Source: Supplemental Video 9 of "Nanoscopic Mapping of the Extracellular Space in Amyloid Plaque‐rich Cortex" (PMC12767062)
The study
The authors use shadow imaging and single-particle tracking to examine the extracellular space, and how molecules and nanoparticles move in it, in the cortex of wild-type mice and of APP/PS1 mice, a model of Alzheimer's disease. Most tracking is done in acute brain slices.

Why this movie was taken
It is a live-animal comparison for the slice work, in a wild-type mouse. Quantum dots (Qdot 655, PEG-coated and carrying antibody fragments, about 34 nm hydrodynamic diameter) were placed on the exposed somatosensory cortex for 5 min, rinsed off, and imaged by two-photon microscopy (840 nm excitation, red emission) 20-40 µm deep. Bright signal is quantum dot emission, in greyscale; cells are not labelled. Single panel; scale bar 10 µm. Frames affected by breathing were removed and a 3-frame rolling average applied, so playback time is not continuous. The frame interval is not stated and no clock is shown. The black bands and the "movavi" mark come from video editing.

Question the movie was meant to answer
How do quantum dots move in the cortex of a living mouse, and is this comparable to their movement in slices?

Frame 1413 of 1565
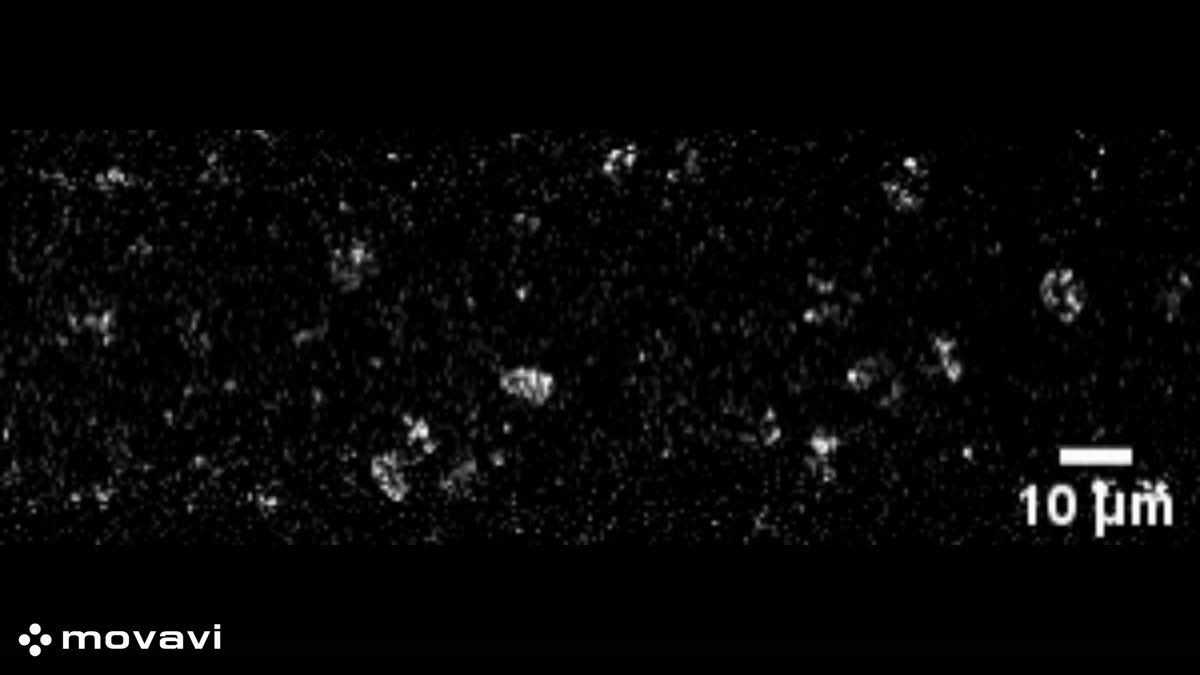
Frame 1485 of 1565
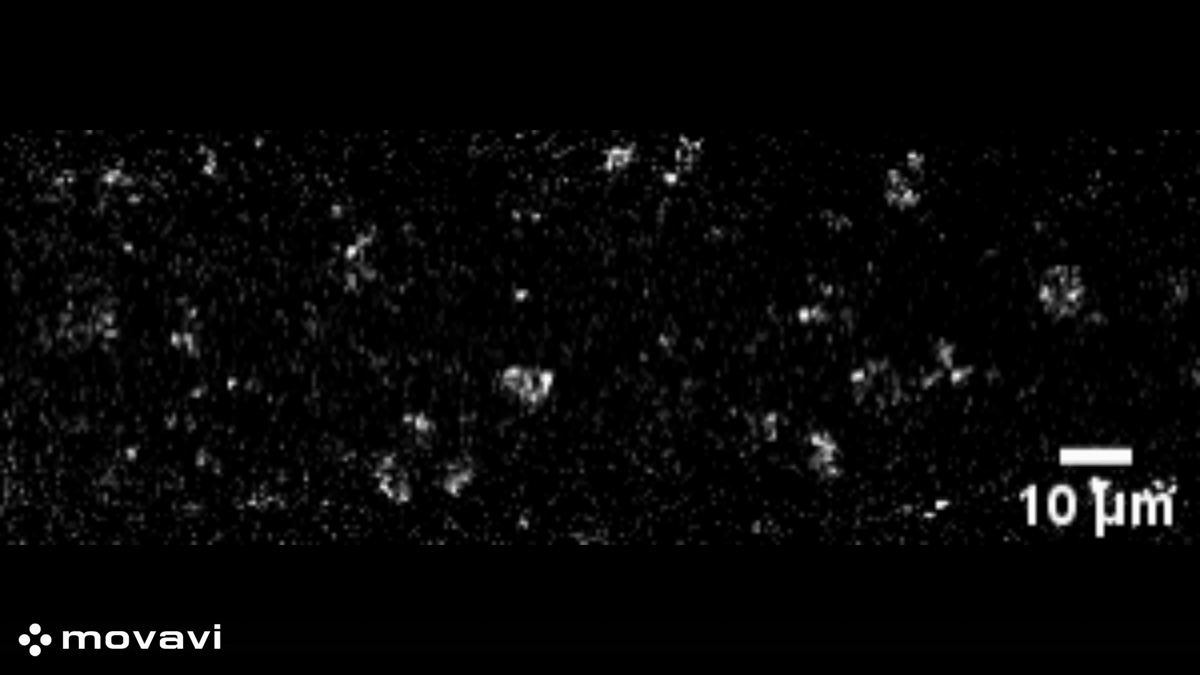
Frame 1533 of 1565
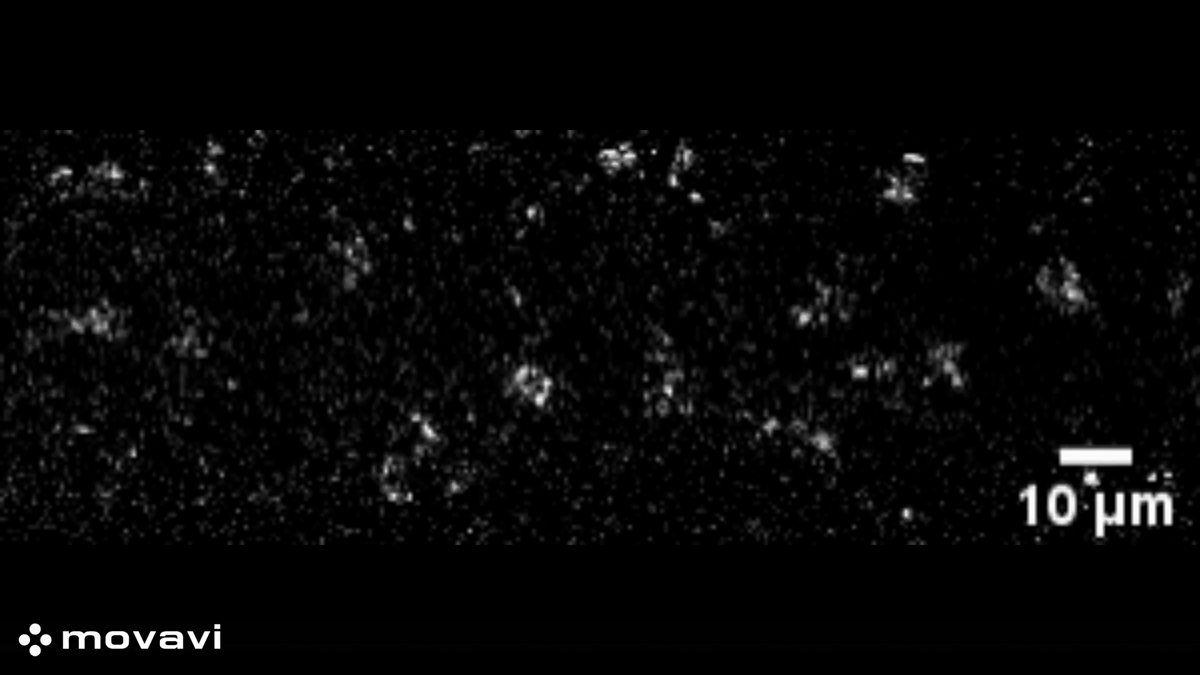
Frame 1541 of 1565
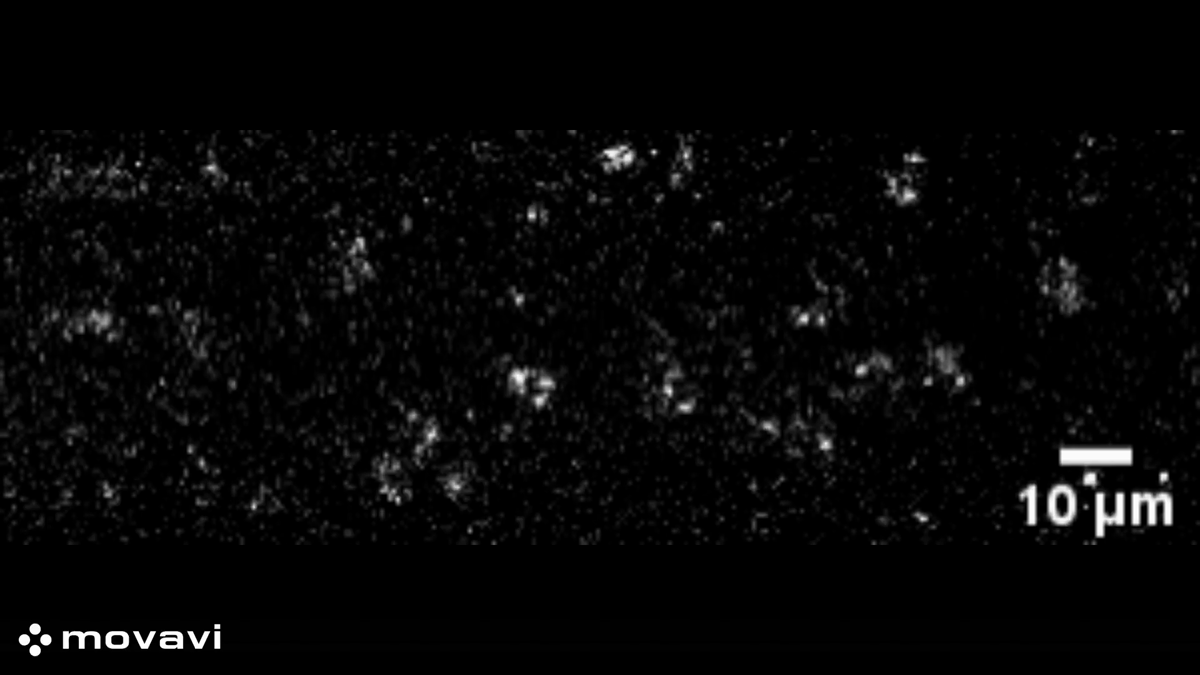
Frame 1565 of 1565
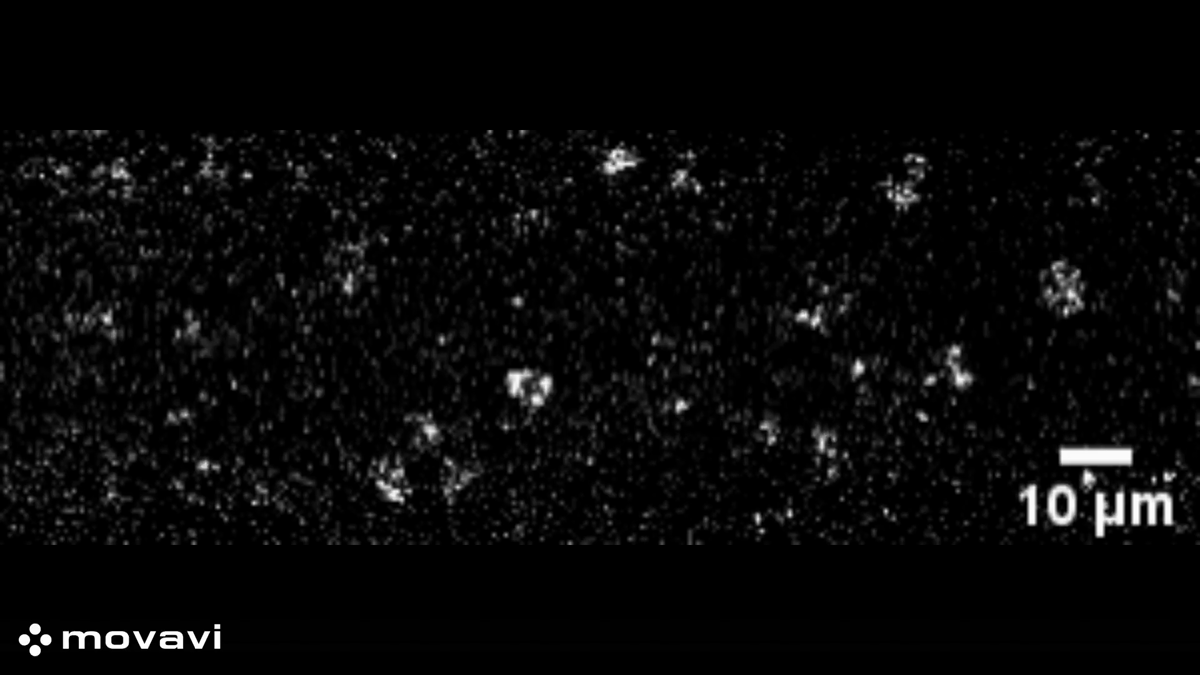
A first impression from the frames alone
The mobile dot stays in focus far longer than free three-dimensional diffusion at its sideways rate would allow. Seen (notes 17-20 and contact sheets): one compact spot wanders about 10 µm leftward, reverses and is found in every view for about 50 processed frames, including through breaths that change the depth in view. Measured in the summary: mean squared displacement of about 6 µm² over 3 and 25 µm² over 12 processed frames, or about 2 µm² per frame in the plane. Inference: equal motion in depth would add about 1 µm² of variance per frame, or about 7 µm rms over 50 frames. A dot in a focal slab a few micrometres thick should then be lost within several frames, whatever the true frame interval. Its persistence suggests nearly planar motion, for example in a flat fluid-filled cleft, along a vessel wall or sheath, or in a channel lying in the image plane. A lucky path, a bright aggregate visible over a wide depth, or several dots joined into one track remain possible. There is only one track.

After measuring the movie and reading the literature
A fast nanoparticle lingers oddly long in focus
In one living mouse brain recording, one bright quantum dot wandered quickly sideways yet stayed visible through about 50 processed images, but how far it moved in depth cannot be told from this movie.

The test that would decide the claim, a measured axial response or multi-plane tracking, is not available, so planar motion is untested. What can be checked is whether the dot is real, how fast it moves, and how surprising its time in focus is.

Quantum dots on the living mouse cortex mostly sit in cell-sized clusters. Late in this recording one bright dot wanders over about 12 by 14 µm. It is one track in one recording. The movie is a rolling average, so I recovered single frames by un-averaging; these match unaveraged Video 8 where the two overlap, although only about half of the bright recovered spots stand out in the raw frames, and Video 8 ends before this event.

My first count, 51 of 54 frames, proved uninformative: the same tracker placed at random scores up to 52. At stricter thresholds the dot is present in 47 and 41 of 54 frames, against placebo maxima of 40 and 21. A blind linker also finds it, 40 points, with shuffled data never above 7. The dot is real. It moves with D of about 0.35-0.5 µm² per frame.

Breath frames recur every 14.4 raw frames. Assuming 1-2 breaths per second, D is about 5-14 µm²/s, near free water and over a hundred times the paper's slice median. This suggests open fluid, but the compartment is unlabelled.

Is the motion flat? The first reader expected loss within several frames. Simulated free 3D motion matches the strict counts in 0.03-0.3% of runs for a 2 µm axial profile, 0.7-4% for 3 µm, 3-12% for 4 µm and 8-23% for 5 µm. The profile in this tissue is unknown, the dot is unusually bright and so visible deeper, and it was chosen as the longest track. Three further results count against the planar story: no excess of other dots uses its path (8 bright detections against 12.9 expected), it is missing or dim at leaked breath frames, and the slice movie shows nothing comparable, though on another microscope.

The paper's text and legends pool 1048 trajectories and call most motion restricted; Fig. S9 itself could not be opened. Fast tracers in perivascular fluid are known, and so is loss from focus as a signature of fast 3D motion. What is left is one well-measured fast dot of undecided geometry.

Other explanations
1. Free 3D diffusion with a lucky path or a deep detection range (~50%). For: the dot is brighter than other long tracks (166 against about 93-140), so visible over more depth; selected as the longest; up to 23% per dot for a 5 µm profile. Against: 0.03-4% for 2-3 µm profiles. Few other fast movers are measurable: 30 mobile-like tracks against 23.8 by chance, so the selection correction is not well known.
2. Several dots joined (~8%). For: single-frame jumps of about 3 µm, dim stretches near 1411-1429, 1528 and 1540. Against: one compact spot per recovered frame; bright detections in this region in earlier frames are below expectation, 8 against 12.9.
3. Noise or averaging artefact (<2%). Against: 41 of 54 frames above 90 against a placebo maximum of 21.
4. Slow flow carrying the dot (~10%, can overlap). For: drift at 2.4 standard errors; MSD rises faster than linearly after lag 10. Against: steps are mostly random.
5. A labelled moving cell (<2%, inference): compact spot, random 1-3 µm steps per frame.
Against a shared flat channel: no excess of other dots on its path.

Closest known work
Nearest opened: PMC6242982 (passages), in vivo two-photon tracking of 1 µm beads in perivascular fluid, advection-dominated, 18.7 µm/s, spaces ~40 µm wide. Same: fast tracer in fluid in live mouse brain. Different: here a 34 nm dot, mostly random steps, compartment unlabelled.
PMC5809147 Spot-On (passages): the same reasoning on fast 3D diffusers leaving focus, with a slab formula; nuclear proteins, not brain.
PMC12767062 (source, passages): same movie, pooled restricted motion.
PMC10351203 (passages): perivascular space sizes, no nanoparticle diffusion.
Not opened, abstracts only: PMC10242443, PMC7979157.
Left as new: one measured fast quantum dot track in living cortex with a per-frame D. Planar confinement is not established. Seven searches found no paper inferring it this way.

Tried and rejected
The 51 of 54 count at threshold 35 was rejected: placebo trackers reach 52. Tracking the averaged movie gave repeated positions and a low lag-1 MSD of 1.44 µm². Tracking in true raw frames is impossible, as Video 8 stops earlier. Other dots on the same path: no excess. Brightness autocorrelation, 0.24, was not used: it was not shown to separate planar from 3D motion. Slice movie: none comparable. Axial resolution could not be measured because breath displacement is unknown. Fig. S9 would not display.

